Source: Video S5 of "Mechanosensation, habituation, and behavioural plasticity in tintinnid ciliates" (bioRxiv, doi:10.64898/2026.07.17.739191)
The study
The authors collect live tintinnids (single-celled marine ciliates living in a vase-like shell, the lorica) from coastal plankton, apply controlled touch or vibration to single cells, and film their cilia and cell body at high speed.

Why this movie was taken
It belongs to the repeated-touch experiments on Schmidingerella sp., which has a transparent lorica. The cell is held at its posterior end by a suction pipette (left of each panel); the oral ciliary band, made of long feather-like membranelles, faces right. A fine glass probe (tip about 0.5-1 µm, right) moves forward into the ciliary band and back, 67 µm at about 400 µm/s, about 0.43 s per touch. 100 touches are given at 2 Hz. Bright-field, no fluorescent marker; touch experiments were recorded at 140-250 fps. After a title card, two panels play side by side: left, stimuli 1-10; right, stimuli 91-100. Each has its own clock in seconds. Scale bars 20 µm.

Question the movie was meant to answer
What do the cilia do around each touch, and how do the first ten touches compare with the last ten?

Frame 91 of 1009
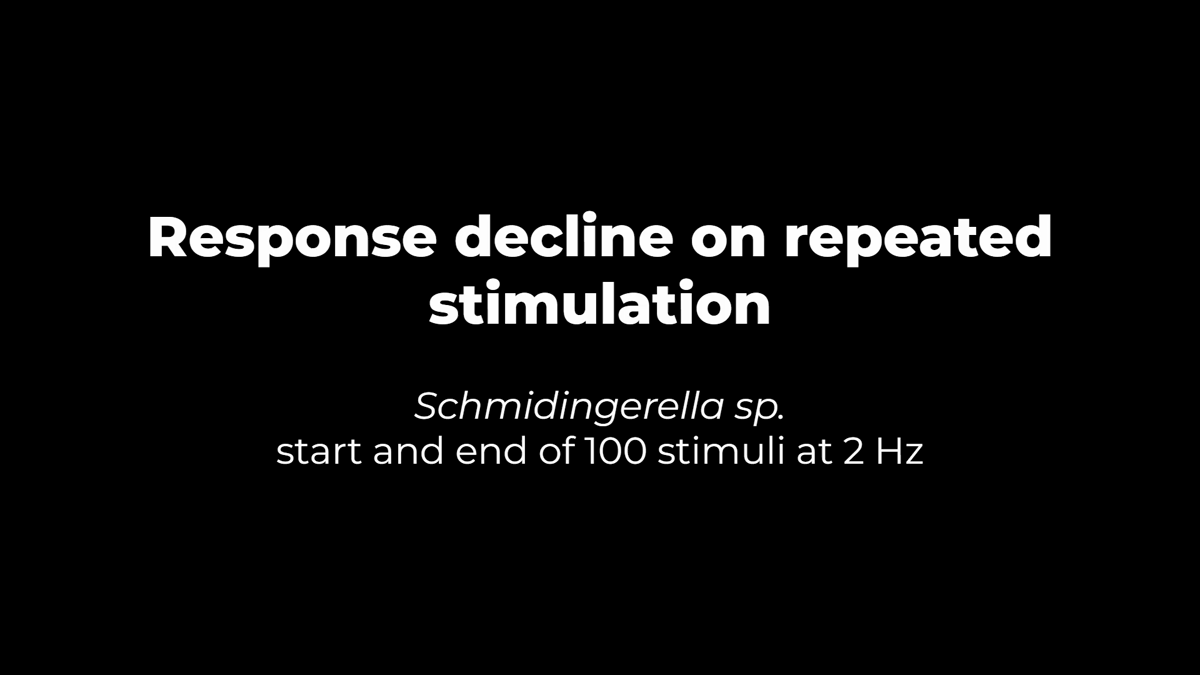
A single Schmidingerella cell is a planktonic ciliate attached inside a vase-like, transparent lorica, with a crown of oral membranelles at the open end. Each membranelle is a plate of many cilia beating as one unit, and the band drives both swimming and the current that delivers prey. In other ciliates, touching the front opens mechanosensitive channels and depolarises the membrane; voltage-gated calcium channels then let Ca2+ into the cilia, which reverse or stop their beat, and in some species contractile fibres shorten the cell. Tintinnids probably use related machinery to fold the membranelles or pull back into the lorica when something bumps them, at the cost of interrupted feeding and swimming.

The experiment asks whether that response survives 100 identical touches at 2 Hz. With a touch lasting about 0.43 s, the cell has little rest between them. A weaker late response could reflect habituation, channel adaptation, incomplete recovery of calcium or the contractile system, or damage; probe contact with the band must also stay equal for the comparison to hold.

The cell's state cannot be judged yet: this frame is only the title card, and its "response decline" is the authors' conclusion, still to be checked against the ciliary band.

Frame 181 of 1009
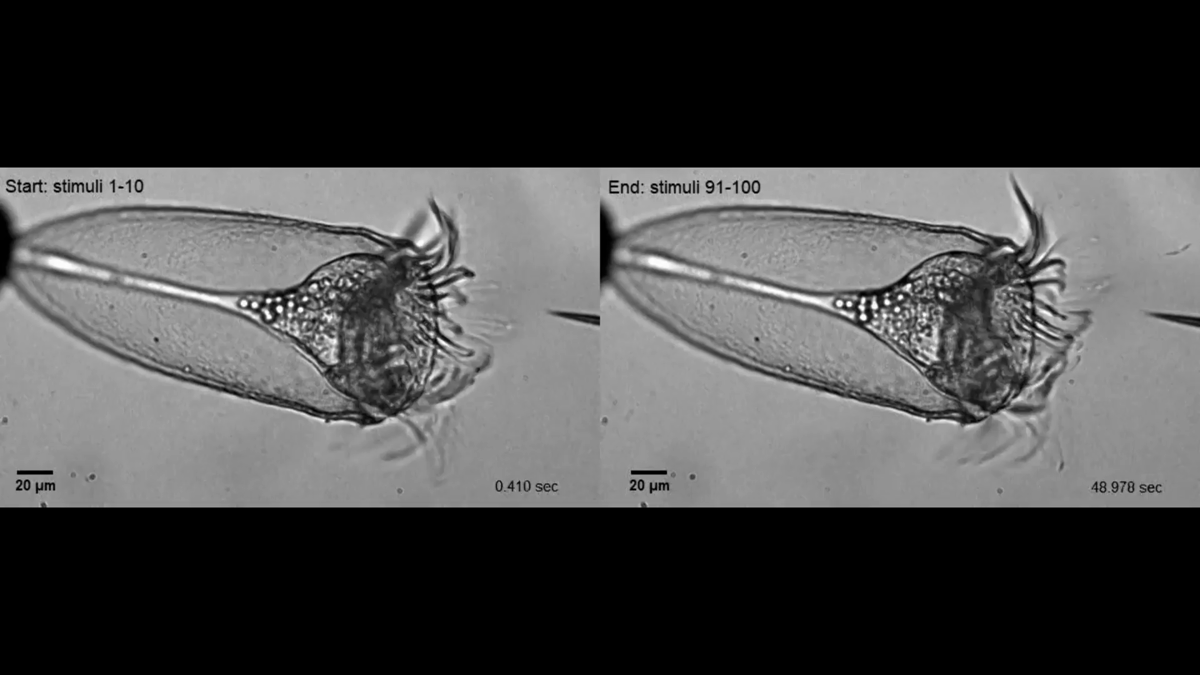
The cell holds its feeding and swimming posture in both periods: its cone-shaped body fills the lorica mouth, the membranelles fan outward, and a long, thin stalk anchors it to the posterior tip of the shell. In tintinnids this stalk is typically contractile and pulls the cell inward, so its extended state means neither panel shows a withdrawal. Some membranelles are sharp and curved while others are faint and smeared, probably because they are beating or lie out of focus; one frame cannot give beat rate or direction.

The probe tip stands clear of the band by a similar distance, roughly 30 µm, at 0.410 s and 48.978 s, so no contact response can be scored yet. After about 90 touches the body, its granules and the crown look intact, and the cell has not stayed retracted. That argues against gross damage or lasting withdrawal, but leaves habituation, channel adaptation and incomplete recovery unresolved.

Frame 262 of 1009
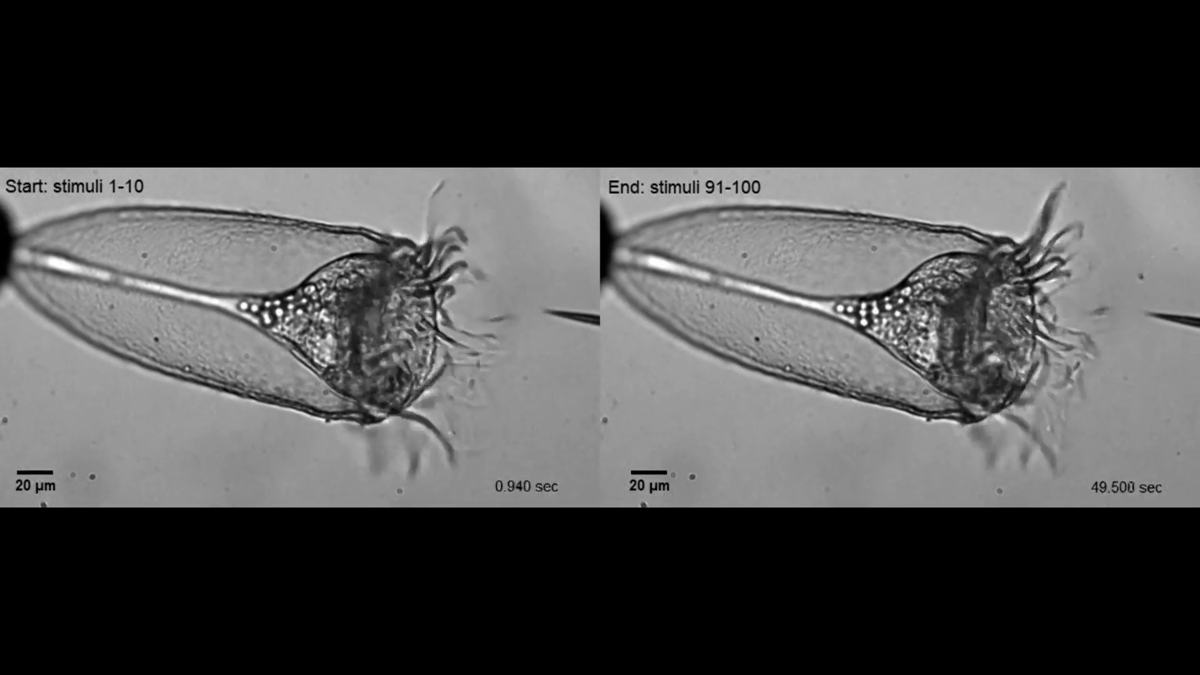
The cell answers touch in both periods by switching its ciliary beat, without withdrawing. Before contact, membranelles on both sides of the mouth repeat their pose every 28 ms, a steady beat near 36 Hz, apart from a brief late slip near 49.04 s with the probe clear. In the early series this rhythm breaks on both sides within the same 14 ms, at about 0.61 s, just as the probe reaches the faint outermost membranelle tips, and it is still absent at 0.940 s. The late band keeps beating through first contact and loses its rhythm only near 49.31 s, with the probe deep. Probe depth matches, so the late cell reacted later rather than being missed.

A change across the whole mouth in one step suggests an electrical signal, probably depolarisation with calcium entering the cilia, as in Paramecium's ciliary reversal (PMC9946239). The early body also shifts about 3 µm toward the lorica base, beginning before the probe reaches the cell's front edge. Reversed thrust would do this, though stroke direction cannot be read at this sampling. The stalk stays long, so this is a ciliary response, not a withdrawal.

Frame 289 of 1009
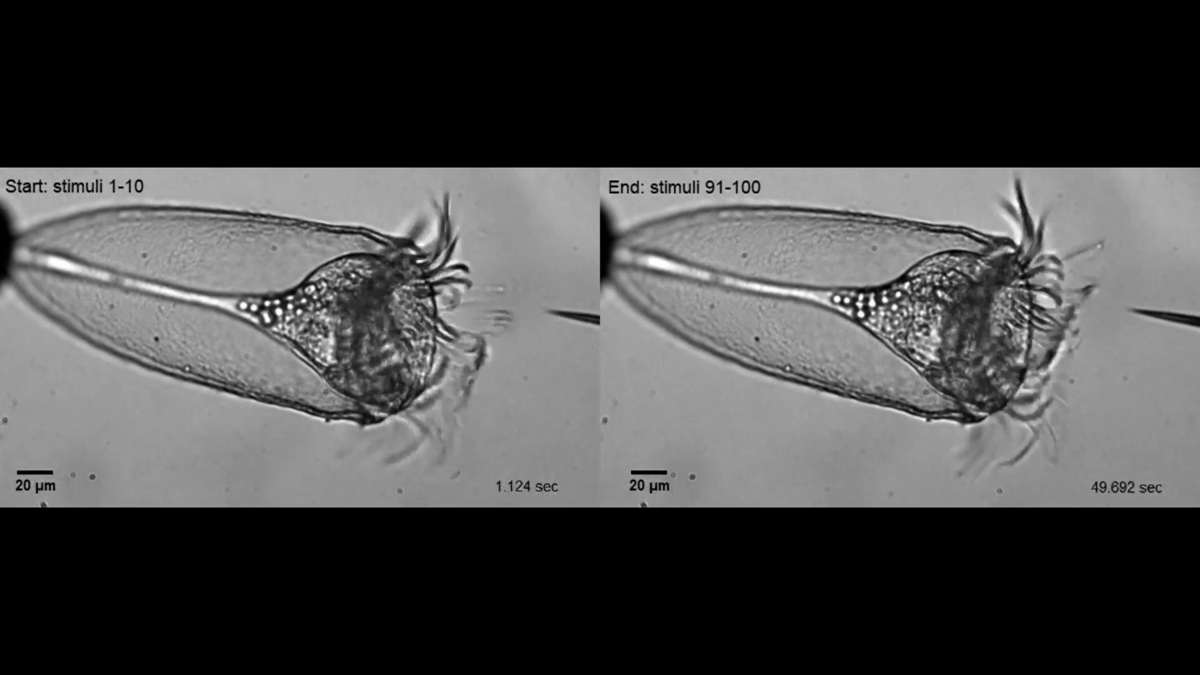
The early cell is still in its altered beat after the probe has gone, while the late cell has nearly finished recovering. In the early series, membranelle poses near 0.98 s repeat best after 42 ms instead of 28 ms, which fits two cycles of a faster beat near 46-49 Hz; the 36 Hz rhythm returns only at about 1.11-1.12 s, some 0.17 s after the probe is fully back. Because nothing is touching the band by then, pushing cannot hold the change. An internal signal must outlast the touch, probably raised ciliary calcium that is still being cleared.

The late band regains its ordinary rhythm between 49.54 and 49.60 s, within about 0.1 s of probe withdrawal, and then alternates regularly between upright and fanned poses near 36 Hz. Its normal rate is therefore intact after 90 touches, which argues against tired ciliary motors.

In another film from this study, a Schmidingerella cell labelled as reversing its cilia also speeds its beat, from 36 to about 50 Hz. The faster beat here is probably the same reversal. The next late touch is just starting, with the probe still clear of the band, and the stalk stays extended.

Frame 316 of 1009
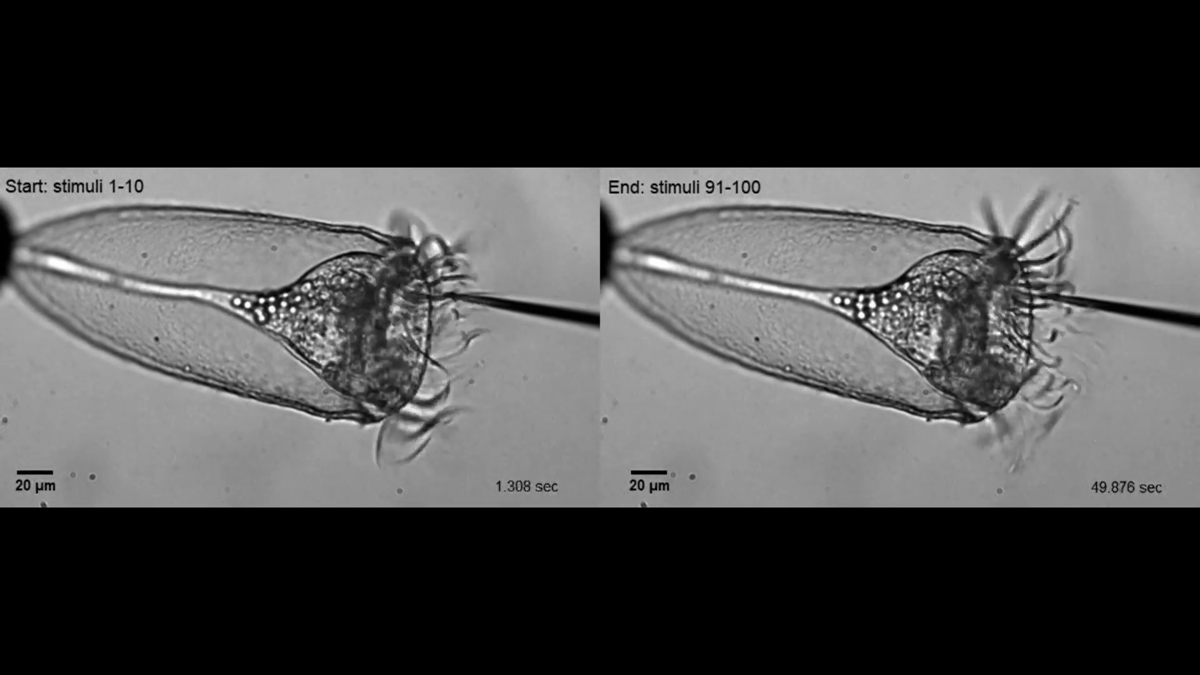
The early cell switches its beat again as soon as the probe arrives, while the late cell beats straight through contact. The early band had only about 0.1 s of ordinary 36 Hz beating (1.11-1.21 s) before the second touch. Its rhythm then breaks on both sides of the mouth by about 1.22 s, with the probe only at the outermost tips. At 1.308 s, with the probe at the cell's front edge, even membranelles far from it are curled and folded. Their distance from the probe argues against simple pushing and fits a cell-wide signal, probably depolarisation with ciliary calcium entry. That so short a rest is enough for a second full reaction shows the sensing pathway is ready again quickly.

The late band keeps its 28 ms repeat on both sides, only slightly blurred near 49.85-49.89 s when the probe is deepest. Its probe enters slightly earlier and goes equally deep, so missed contact does not explain the missing reaction. The late body barely moves (about 0.1 µm against 2 µm or more early), so most of the early body's backward shift comes from the altered beat rather than from the push. Neither stalk shortens.

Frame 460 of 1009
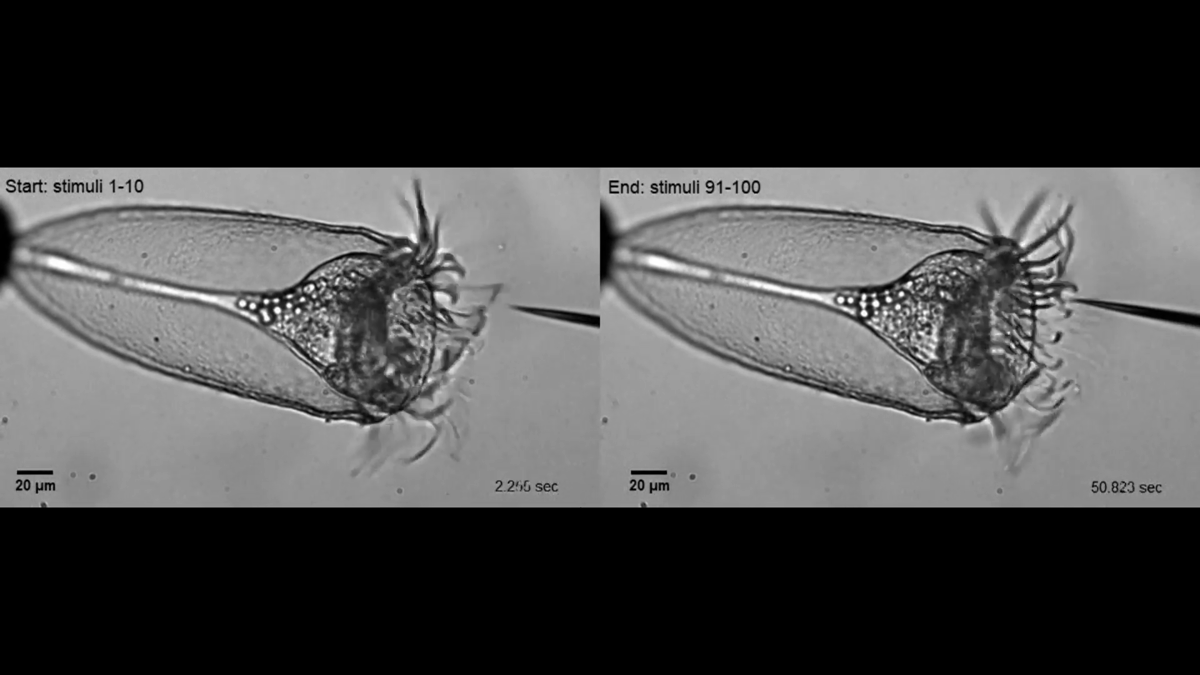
The early cell spends almost the whole interval in its altered beat, while the late cell keeps its ordinary rhythm through contact. After the second early touch, membranelles run through three poses in turn from about 1.39 to 1.51 s and then repeat them, a 42 ms repeat that fits two cycles near 47 Hz. The same curled hooks at 1.916 and 1.980 s, during the third touch, are 64 ms apart, three such cycles, so the band is beating faster rather than holding still. Normal 36 Hz beating returns only for about 0.05 s near 1.70-1.75 s and again from about 2.19 s. With reactions of 0.45-0.5 s to touches half a second apart, each touch almost runs into the next. Recovery after touch three reaches the side of the mouth farther from the probe roughly 60 ms before the other.

The late band repeats its pose every 28 ms throughout the rest of touch 92 and with the probe deep in touch 93. Its only lapse is about 90 ms long (50.53-50.62 s), as the probe leaves, without curling or a clear body shift. Its ordinary rate argues against failing ciliary motors and points upstream, to sensing or signalling. Neither stalk shortens.

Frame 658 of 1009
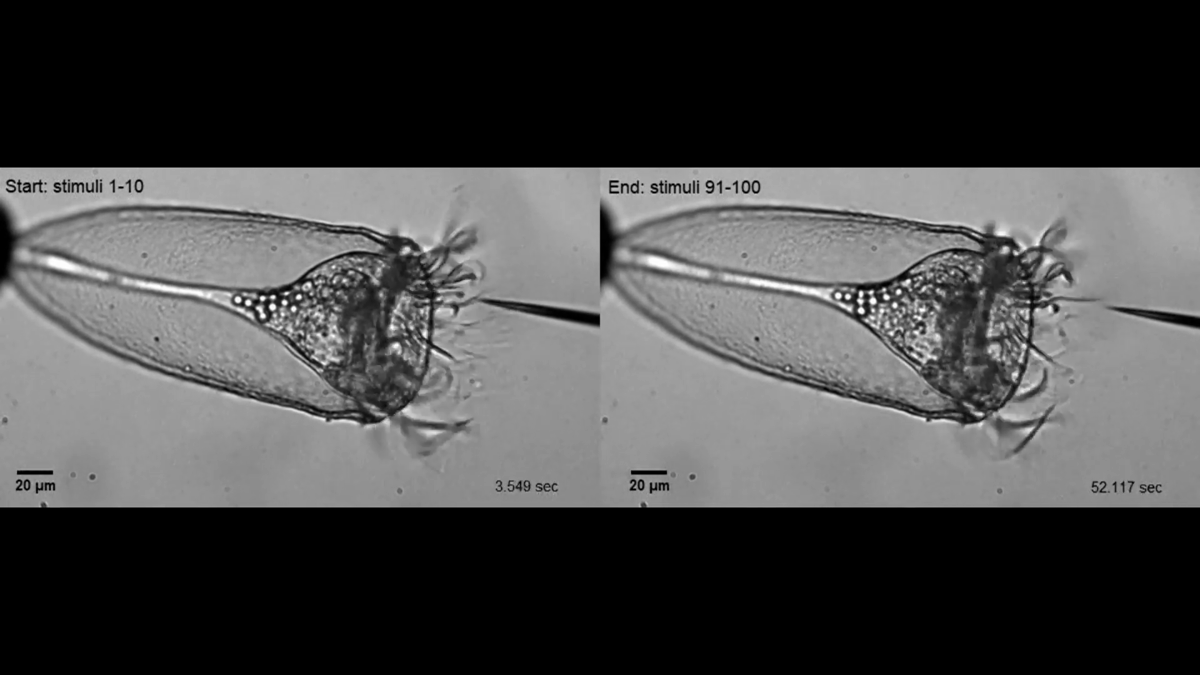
The late cell reacts clearly to two touches here, so its response is intermittent rather than lost, while the early reactions are getting shorter. After a fourth touch (51.02 s onward) that leaves its rhythm unbroken, the late band loses its 36 Hz beat on both sides of the mouth at about 51.42 s, during touch 95, and regains it near 51.70 s. It switches again near 52.00 s, during touch 96, and shows short, curled membranelles by 52.117 s. Both switches begin 0.11-0.16 s after the probe reaches the outer tips, when it is already deep.

The early cell still reacts to touches four, five and six, each time across the whole mouth. Reactions four and five last about 0.3 s, against 0.45-0.5 s for the first three, so the band now regains ordinary beating for 0.2-0.25 s between touches (2.60-2.83 s, 3.18-3.34 s). At the sixth touch the rhythm is lost from about 3.35 s and has not returned by 3.549 s. The hooks at 3.026 and 3.090 s are again 64 ms apart, as a 47 Hz beat would give.

Faster recovery suggests that less calcium enters per touch or that it is cleared sooner. Both stalks stay extended.

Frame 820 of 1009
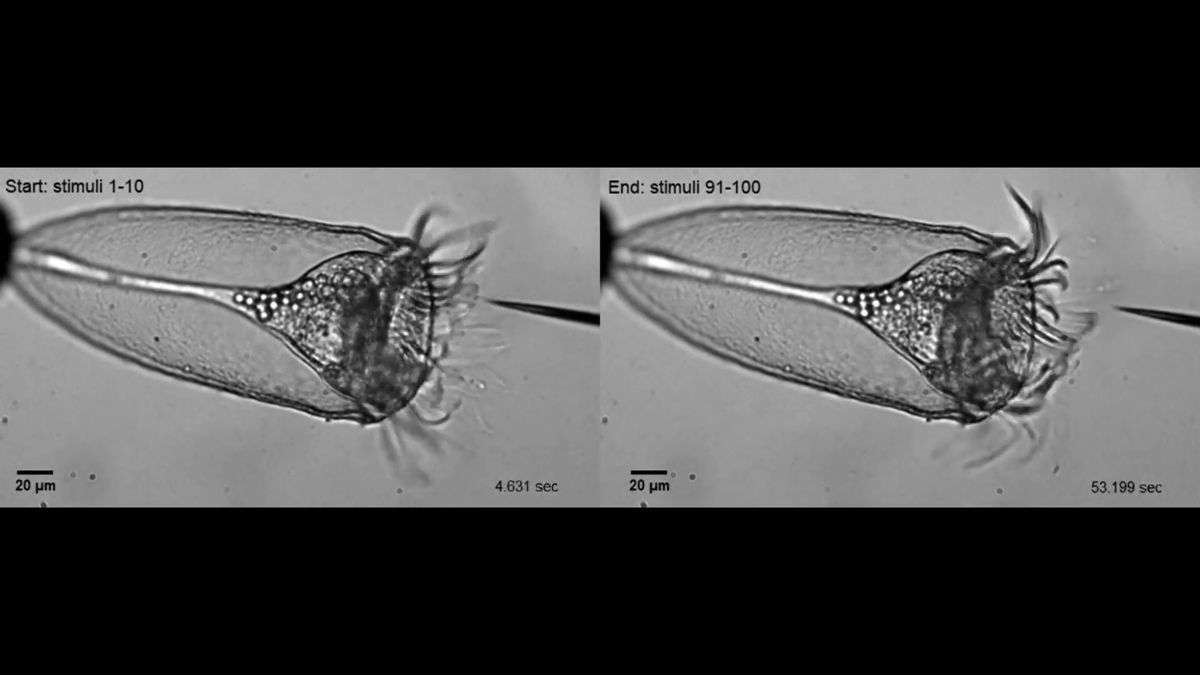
The early cell still reacts to touches seven and eight, but later and for less time. Its 36 Hz rhythm breaks near 3.94 s at touch seven, about 0.09 s after the probe reaches the outer tips, and returns near 4.15 s. At touch eight there is some irregularity at about 4.34-4.42 s, then a return to ordinary beating with the probe already deep (4.45-4.50 s), which is why the band looks fanned and unaffected at that stage. The clear switch comes only at about 4.54 s, roughly 0.15 s after first contact, and lasts to the end of the interval. At the first touch it came with contact itself. The cell now seems to need a deeper or longer push, as if its threshold had risen.

The late band recovers from touch 96 by about 52.3 s and then keeps its rhythm through touches 97 and 98, on both sides of the mouth, despite equal probe depth. A rising delay within a few seconds, in a band that returns to its normal rate every time, fits habituation, channel inactivation or incomplete calcium recovery better than slow damage. In Paramecium, calcium quickly inactivates the ciliary channels that let it in (PMC9946239). Both stalks stay extended.

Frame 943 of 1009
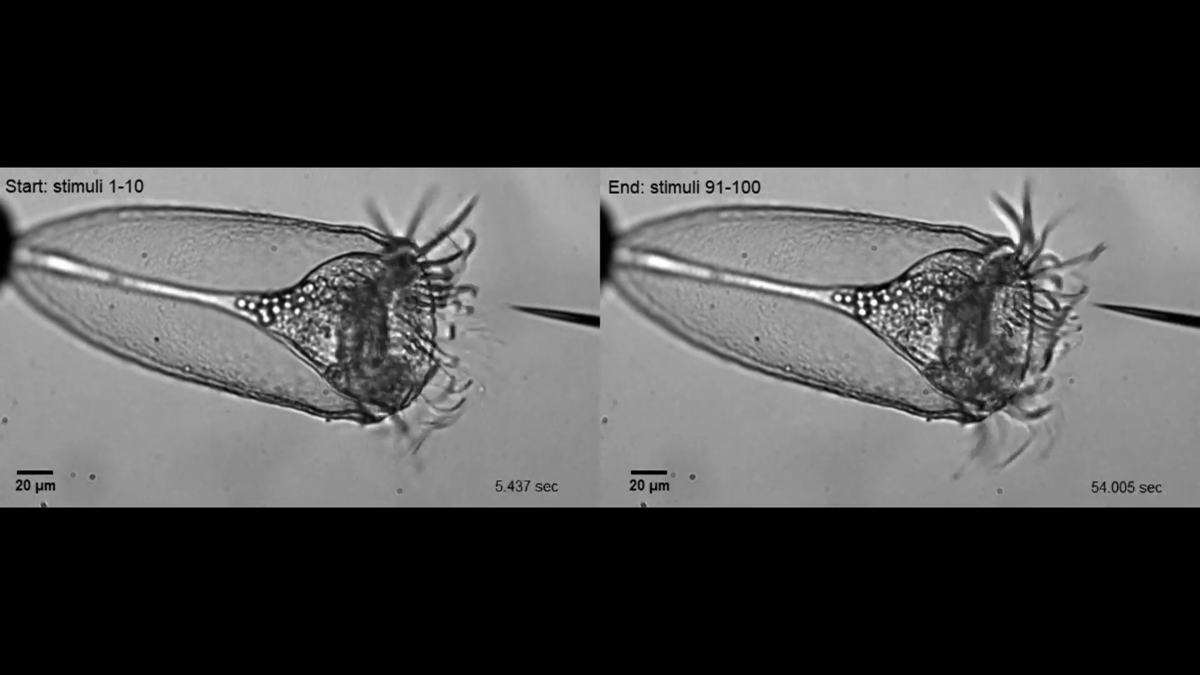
Both cells react to this touch, so the late period is not simply unresponsive. Early touch eight ends with ordinary beating back near 4.73 s. At touch nine the early rhythm becomes uneven from about 4.90 s and is lost on both sides of the mouth from about 4.98 to 5.34 s; short hooked membranelles beside the probe at 5.112 s and again at 5.175-5.239 s belong to this altered, faster beat, which a 42 ms repeat near 5.17 s supports. It outlasts the probe's full withdrawal by about 0.1 s, so pushing cannot explain it. This reaction is longer than those to touches seven and eight, so decline is uneven rather than stepwise.

The late cell, beating normally until the probe is deep, loses its rhythm across the mouth at about 53.53 s (touch 99) and regains it only near 53.90 s. Between 53.62 and 53.65 s many membranelles hardly change from frame to frame, either a near-stall or a beat too fast for this sampling. The reaction is as long as the early one, and the body moves back about 1.7 µm, against no more than 0.6 µm at touches 97 and 98. When the late cell fires, then, it can still fire fully; what has fallen is how readily it does so. Both stalks stay extended.

